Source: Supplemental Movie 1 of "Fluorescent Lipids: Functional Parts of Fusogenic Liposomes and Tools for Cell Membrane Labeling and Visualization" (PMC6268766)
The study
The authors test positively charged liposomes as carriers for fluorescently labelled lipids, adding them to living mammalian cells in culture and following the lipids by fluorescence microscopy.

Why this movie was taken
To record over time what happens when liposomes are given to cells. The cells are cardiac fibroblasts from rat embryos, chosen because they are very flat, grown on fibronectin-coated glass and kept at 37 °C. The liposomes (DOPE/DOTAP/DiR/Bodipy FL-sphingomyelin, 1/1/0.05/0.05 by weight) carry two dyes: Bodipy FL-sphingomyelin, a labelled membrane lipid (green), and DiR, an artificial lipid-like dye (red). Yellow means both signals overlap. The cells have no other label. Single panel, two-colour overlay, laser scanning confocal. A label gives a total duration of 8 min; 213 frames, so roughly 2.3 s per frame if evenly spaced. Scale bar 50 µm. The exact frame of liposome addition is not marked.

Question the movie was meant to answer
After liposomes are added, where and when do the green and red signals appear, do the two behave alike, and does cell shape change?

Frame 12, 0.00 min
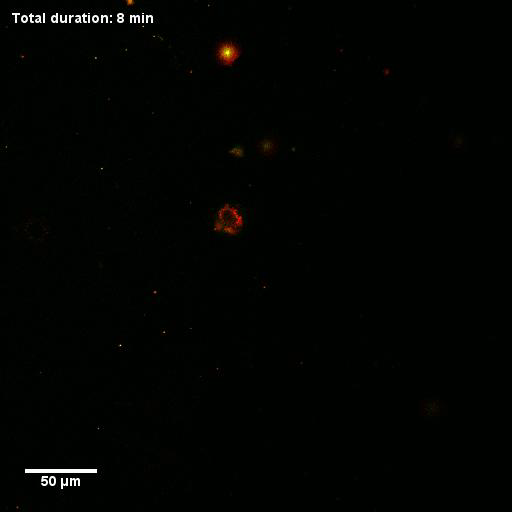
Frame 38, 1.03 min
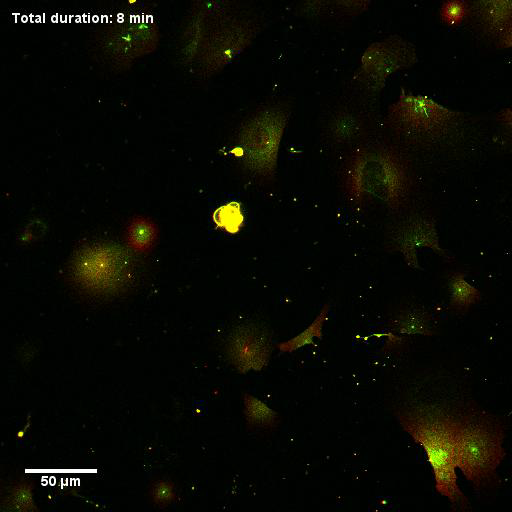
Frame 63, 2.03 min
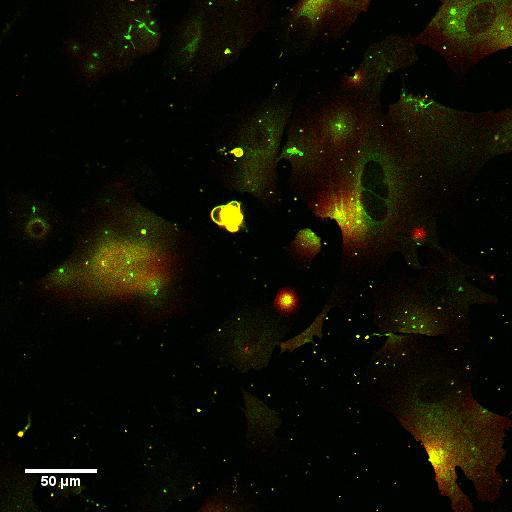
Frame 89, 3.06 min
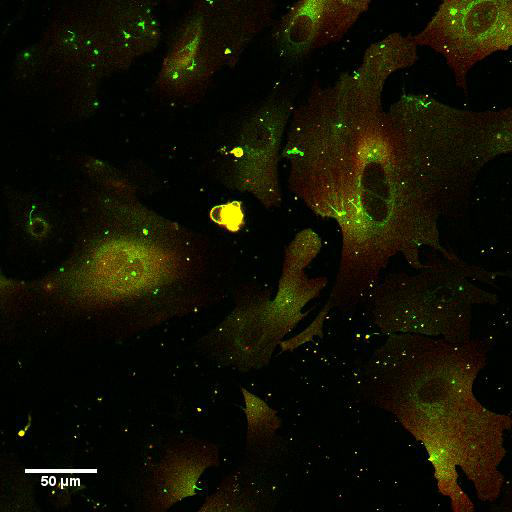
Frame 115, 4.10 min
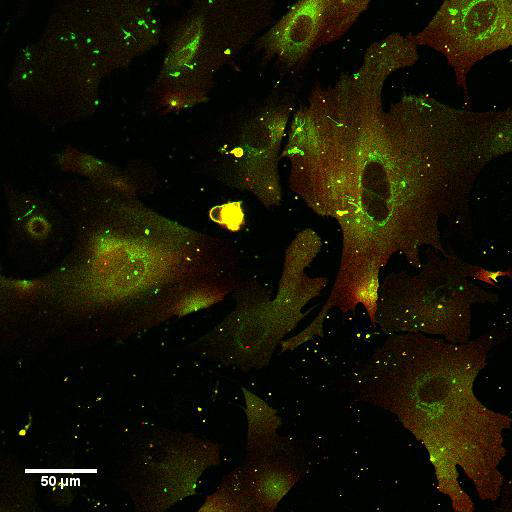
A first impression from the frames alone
Crowded Bodipy may shift its emission and contribute to the DiR-rich start. Seen: many sites begin almost purely in the DiR channel and become sphingomyelin-rich within seconds. Established: Bodipy FL lipids self-quench when concentrated and can form red-shifted emitting dimers, so a crowded deposit can lose signal in its normal band. Inference: part of the initial DiR signal could be red-shifted Bodipy if the detection band and excitation allow it. This is distinct from faster DiR diffusion. It cannot easily explain the DiR halo outside the core, where Bodipy is dilute, so two mechanisms may be superimposed.

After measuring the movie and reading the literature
Red-first liposome spots are not crowded Bodipy
In 60 of 216 liposome fusion spots only the red dye shows in the first frame, but this red already lies in a wide, thin patch of membrane and grows rather than fades as green appears, so a colour change of crowded green dye is unlikely and faster spread of the red dye, already reported by the authors, fits better.

The decisive experiment, liposomes carrying Bodipy alone read in the DiR channel, is not in this paper, and the scan order is not stated. What follows is a test by location, timing and optics in one movie.

When a liposome fuses with a cell, its two dyes enter the membrane. The first reader saw sites that begin almost purely in the DiR colour and proposed that crowded Bodipy, which can dim in green and emit further to the red, supplies part of that red.

The red-first start is real but not general. Of 216 onsets, 60 showed only red in the first frame, none only green, and 99 both. Green followed within one frame in all 60.

Crowding fits poorly. The first-frame red is a disc several micrometres wide around a docked liposome whose own green is nearly unchanged. In 31 of 36 measurable sites the disc had under half the green that equally red membrane had three frames later; 12 of 36 did have some green. The denser core one frame later was brighter green in 29 of 29, so sphingomyelin shines at higher density than in the disc. If Bodipy fed the red channel, red should fall as green rises. Summed red rose in 48 of 49 sites and fell in none, although continued release could mask a small fall.

The optics agree. DiR was excited at 633 nm, and Bodipy dimers absorb best at 577 nm. In Fig. 5, cells given ceramide complexes took up almost no DiR, and their bright Bodipy Golgi looks plain green in the four cells shown. The idea was reasonable: the Bodipy spectrum has a weak bump beyond 600 nm, and the same laboratory later used Bodipy dimers, excited at 488 nm, to tell fusion from endocytosis.

The ordinary account is faster red spread. Green two frames after onset was still narrower than red one frame after onset in 76 of 81 sites, which no scan delay can produce. The paper already reports faster DiR in text and Fig. 3.

What makes the very first frame red-only is less clear. The same width test there is near even (58 of 104), and green lags red by about 0.6 frame. A microscope scanning green before red would add such a lag, and disappearing compact spots tended to end green-only (39 against 8), but motion tests disagreed. That contribution is untested.

A small dimer share in saturated core pixels cannot be excluded; I give it 6%.

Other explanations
1. Crowded Bodipy emitting in the DiR channel (the proposal): about 2% as main cause, 6% as a small contribution. FOR: Fig. 1 shows a weak Bodipy bump near 620-630 nm with a tail to about 690 nm; the same group detected Bodipy FL dimers at 690/50 nm under 488 nm excitation, so leakage through LP 650 is possible if 488 nm is on during red detection. AGAINST: 633 nm excitation for DiR while dimer absorption peaks at 577 nm; disc location (31 of 36); summed red falls in 0 of 49 (continuing release could mask a small fall). Bright Bodipy-rich structures carry 0.17-0.53 red per unit green, 0 to 0.2 in lowest-decile pixels; the mean includes real DiR. Nearest available control, Fig. 5 ceramide/BSA in CHO cells, where DiR was barely taken up and settings were stated identical: bright Bodipy-ceramide Golgi is plain green without visible red in the 4 cells shown. It is another lipid and cell type.
2. Self-quenching or transfer to DiR hiding green at the start: about 8% as a contribution. FOR: green sums climb after red is flat at several sites. For the Bodipy-cholesteryl ester, a different dye, the authors say transfer to DiR would quench it. AGAINST: cores are brighter green than the disc in 29 of 29; docked dots are already green; authors state no FRET for this pair; clipping and slower transfer also explain the climb.
3. Frame-sequential scanning, red after green: about 40% as a contribution to the first frame, excluded as the sole cause of the halo (76 of 81). FOR: lag near half a frame; compact appearances 163 red-only against 13 green-only, disappearances 8 against 39, although many lie in cells and may be fusions. AGAINST: dark-background departures only 1 against 3; motion slopes mixed in sign (0.66, 0.43, -0.39); change-correlation inconclusive; single-colour transients 1 red, 0 green.
4. Compression/display artefact: under 5%; one-way and in large spots.

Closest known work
PMC6268766 (source, opened) is nearest for the observation: same movie, reports faster DiR. Left over here: only the count (60 of 216 red-only first frames) and the tests against a Bodipy or scan-only account.
PMC5855568 (opened) is nearest for the proposed mechanism: same group, similar liposomes with Bodipy FL-DHPE; uses the monomer-to-dimer shift (525/30 against 690/50 nm, 488 nm excitation) to separate fusion (high monomer, low dimer) from endocytosis. The photophysics is the same; it has no DiR in that assay and no single-site time course.
PMC3046177 (opened, passages): Bodipy-SM excimers in living erythrocytes; red/green approached but did not exceed 20% at 3 µM, with other detection settings.
PMC6667493 (opened, passages): red-shifted Bodipy dimers in living cells, absorption maximum 577 nm, excited at 561 nm.
PMC11427787 (found, not opened): concentration quenching in bilayers.

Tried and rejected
Motion test for scan lag: the first version was confounded by shared position noise; the second gave inconsistent slopes, because small dots lose colour and some links are mismatched. Change-correlation test: selection bias dominates; the yellow clump gives only a weak lag (0.02-0.04). Single-colour transients (1 red, 0 green): uninformative because compression whitens small dots. Width-intercept lag: ill-conditioned, 0.08 frame. Dark-background departures: too few (1 red-only against 3 green-only). Scan order therefore stays open. An earlier red-seeded list (37 of 96) was replaced by symmetric seeding because it was biased against green-first sites.

